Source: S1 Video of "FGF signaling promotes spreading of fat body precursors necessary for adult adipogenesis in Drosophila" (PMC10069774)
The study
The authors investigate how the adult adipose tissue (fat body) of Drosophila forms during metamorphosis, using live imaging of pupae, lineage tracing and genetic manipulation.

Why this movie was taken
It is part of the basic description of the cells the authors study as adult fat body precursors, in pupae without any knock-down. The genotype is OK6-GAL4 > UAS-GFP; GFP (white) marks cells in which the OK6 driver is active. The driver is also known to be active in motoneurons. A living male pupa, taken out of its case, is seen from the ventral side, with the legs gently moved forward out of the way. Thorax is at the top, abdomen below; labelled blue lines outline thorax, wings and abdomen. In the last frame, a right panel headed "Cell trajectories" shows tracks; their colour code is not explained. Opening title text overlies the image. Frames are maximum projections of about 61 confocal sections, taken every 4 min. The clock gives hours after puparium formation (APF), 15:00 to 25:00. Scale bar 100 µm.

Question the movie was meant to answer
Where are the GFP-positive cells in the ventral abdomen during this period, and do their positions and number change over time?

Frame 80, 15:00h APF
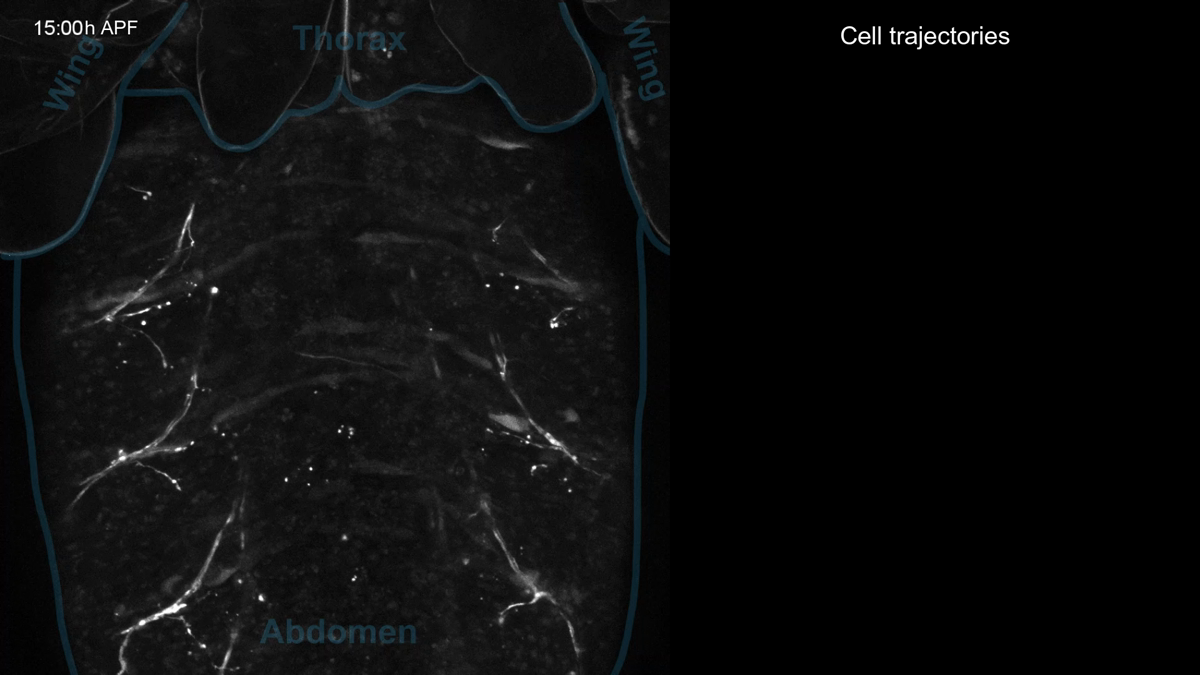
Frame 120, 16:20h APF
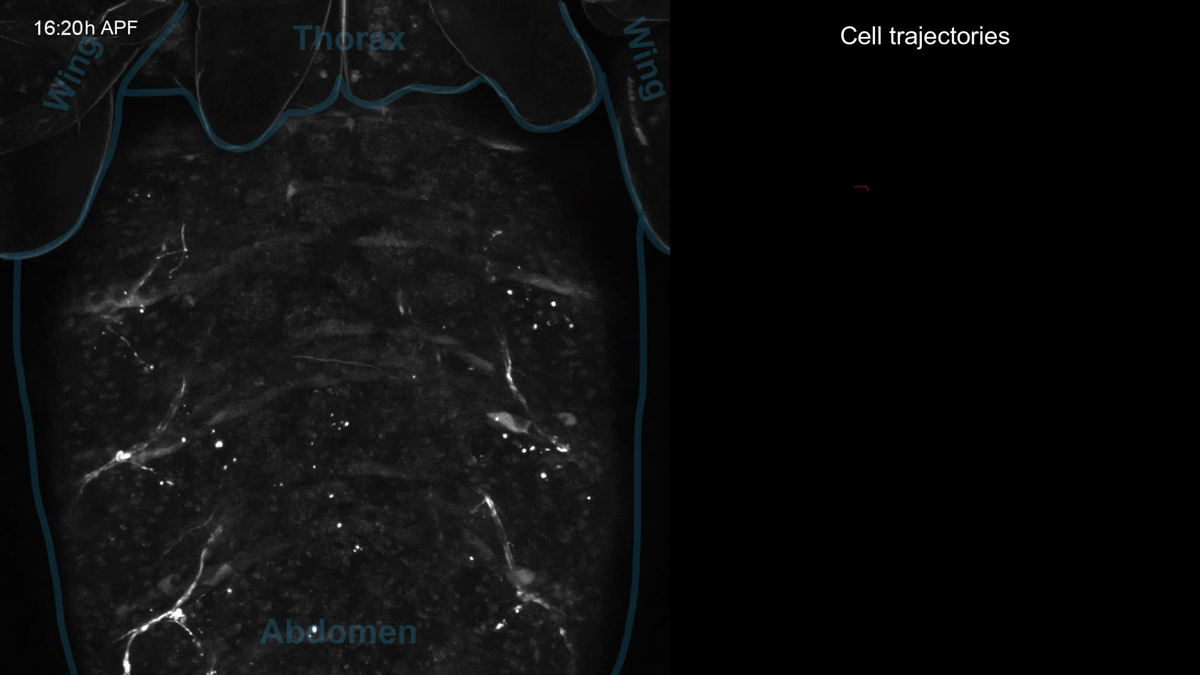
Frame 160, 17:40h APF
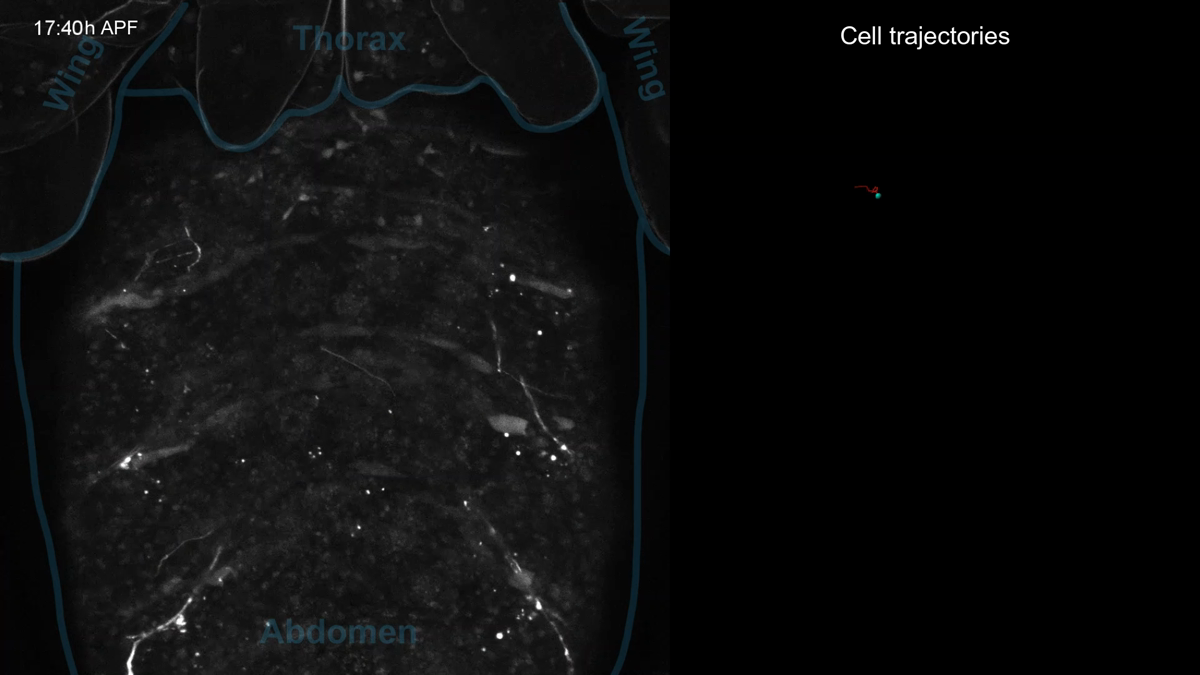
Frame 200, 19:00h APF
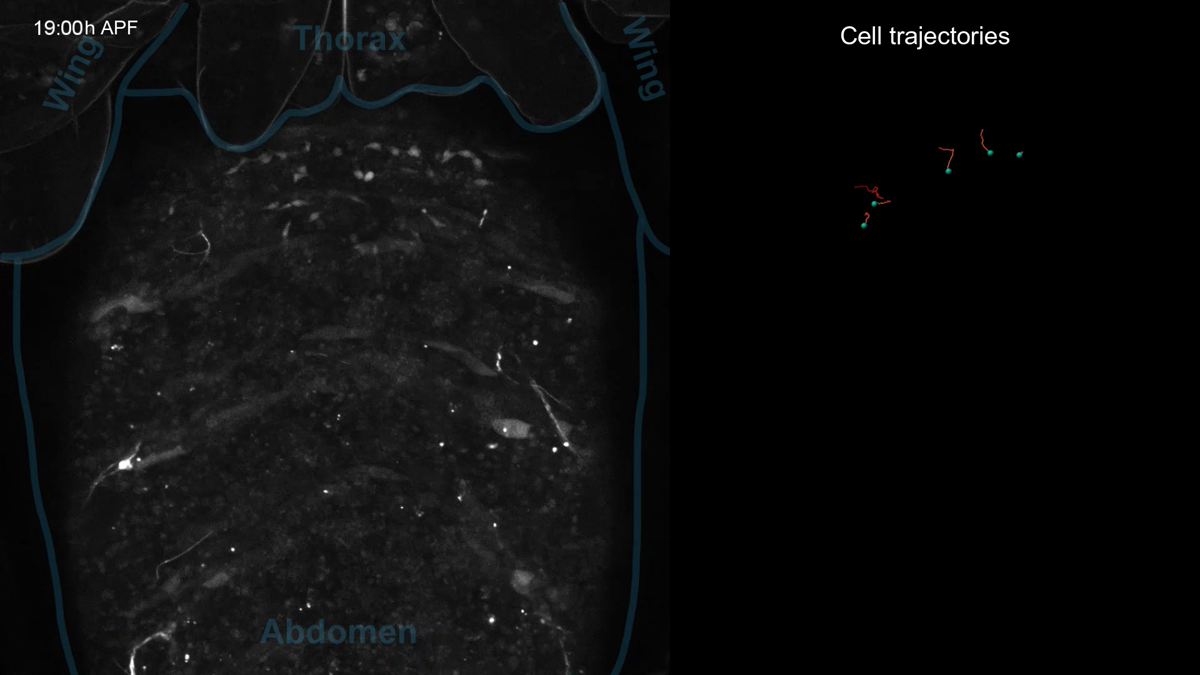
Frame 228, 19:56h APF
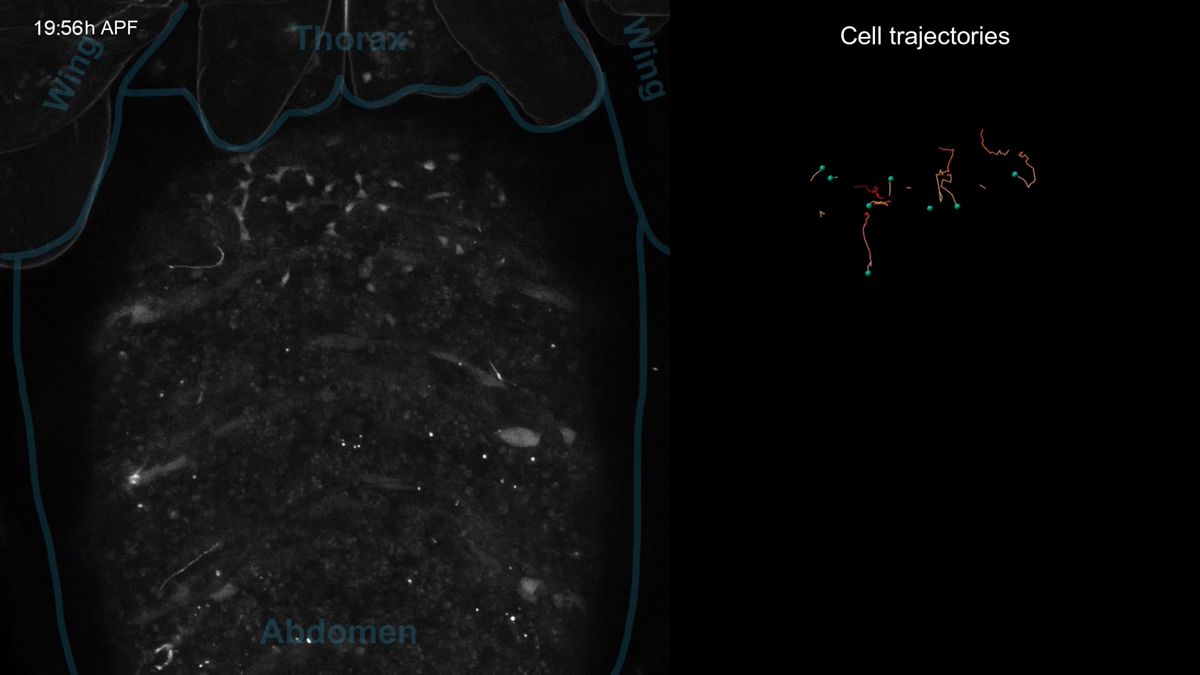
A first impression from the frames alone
The early rise in cell number outpaces the divisions seen. Frames: there are a few faint bodies at 16:20, but a transverse band plus a second row, roughly twenty bodies by eye, at 19:00. My notes identify only two divisions in that interval, at 16:48 and 18:32. Inference: even if several divisions were missed, most of this rise probably comes from entry, ascent from deeper tissue or GFP switching on. Division would dominate later. This separates a seeding phase from a multiplying phase, which the movie's overall impression blurs.

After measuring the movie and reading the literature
Early fat-cell rise: mainly arrival, partly division
In one pupa, visible fat-cell precursors behind the thorax rise from about 4 to about 24 in under three hours, and I could find only 5 clear (at most about 10) divisions, so probably more than half of the rise is cells arriving or becoming visible, though cells divide from the start.

What could not be tested comes first. The origin of the newly seen cells needs depth or photoconversion data, and no second animal at this stage is available. What follows rests on one pupa.

The adult fat body of the fly forms from single precursors that, by the source paper, come from the thorax at about 15 h and multiply in the abdomen. The first reader judged that the rise in cells between 16:20 and 19:00 outran the two divisions seen, and proposed a seeding phase before a multiplying phase.

The rise is real. Visible cells behind the thoracic border go from about 4-5 to about 24-25, a gain of about 20 that holds at three of four thresholds and, slightly smaller, under a stricter filter. Background stays flat.

The division count was too low. Strips show five clear divisions and up to five doubtful ones; two detectors added no clear case. The criterion matches the paper's own examples (S1 Fig B). Divisions thus explain 5-10 of about 20 new cells. Traced backwards, about 14 of 25 cells lead to the strip at the thoracic border or leg edge, at most 4 to the one free cell present at 16:20, and about 6 to faint bodies first seen inside the field. These traces are approximate, as tracks swap in crowds. Some cells are seen to leave the midline strand at the border.

So recruitment, in the wide sense of entry or becoming visible, probably supplies more than half of the gain. Crossing is seen for a few cells only. The faint interior starters, and the two- to threefold brightening of many cells, may equally reflect ascent or rising GFP.

The switch between phases is not shown. Clear divisions per cell-hour are 0.14 early (5 events) and 0.08 later (14 events); including doubtful ones, 0.27 and 0.11. The early number is too small to call a difference, and undercounted faint cells would inflate it. The share of growth due to division is 25-50% early and about 50-75% later, ranges that meet. Even at 30-36 h the paper's 132 mitoses fall short of the roughly 194 extra cells implied by its 10.2 h doubling time (Fig 2E), which leaves room for continued entry or for missed divisions.

The paper already reports arrival with proliferation, and Fig 1E shows the growing field. It gives no budget before 30 h, and the movie's track panel follows only 4-5 cells at 19:00. What remains is a rough budget for a reported process, with the reader's division count corrected and the two-phase idea left unproven.

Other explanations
1. Division alone: needs about 20 divisions; at most 10 found. For it: faint divisions and those under the legs could be missed. About 5%.
2. Mainly visibility (ascent or GFP rise inside the abdomen): for it, about 6 of 25 cells start as faint bodies inside the field and many brighten; against it, about 14 of 25 lead back to the border strip and some crossings are seen. About 25% as main source; projections cannot exclude it.
3. Display or focus change: against it, flat background and muscle and a threshold-independent gain; for it, one lateral muscle dims, which would lower rather than raise counts. About 3%.
4. Uncovering by leg or body shift: the leg outlines stay put, but cells hidden under the legs cannot be counted. About 7%.
5. Blood cells or nerve debris among faint round bodies: the paper scores blood cells OK6-negative (Fig 1F); may affect a few.

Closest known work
PMC10069774 (source, opened): same movie; already says the cells arrive from the thorax and proliferate. Left as new: only a rough arrival-versus-division budget for 16:20-19:04 in one animal. PMC8724577 (review, opened): calls the origin of the adult fat body unidentified and cites a suggestion that thoracic adepithelial cells are precursors; same origin idea, no live imaging or counts. PMC10560556 (pupal blood cells, abstract only): bears on rival 5. Five searches found no other count at this stage; a 2023 study of adult fat body development that I recall was not found and is untested.

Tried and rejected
Forward tracking swaps between neighbours, so no formal entry count was taken from it. Backward tracing also merges neighbours; given as approximate only. Mitosis detectors (139 raw and 272 merged candidates) were mostly noise or cells passing; used as prompts. The unreadable late sheet of a check was redrawn for 53 selected sites: at most one to three more plausible late divisions, so about 20 stands. The pair near (335,145) at 17:36 is two separate cells (row G). My first draft said early cells divide at least as often as later ones; withdrawn, because five clear events are too few.

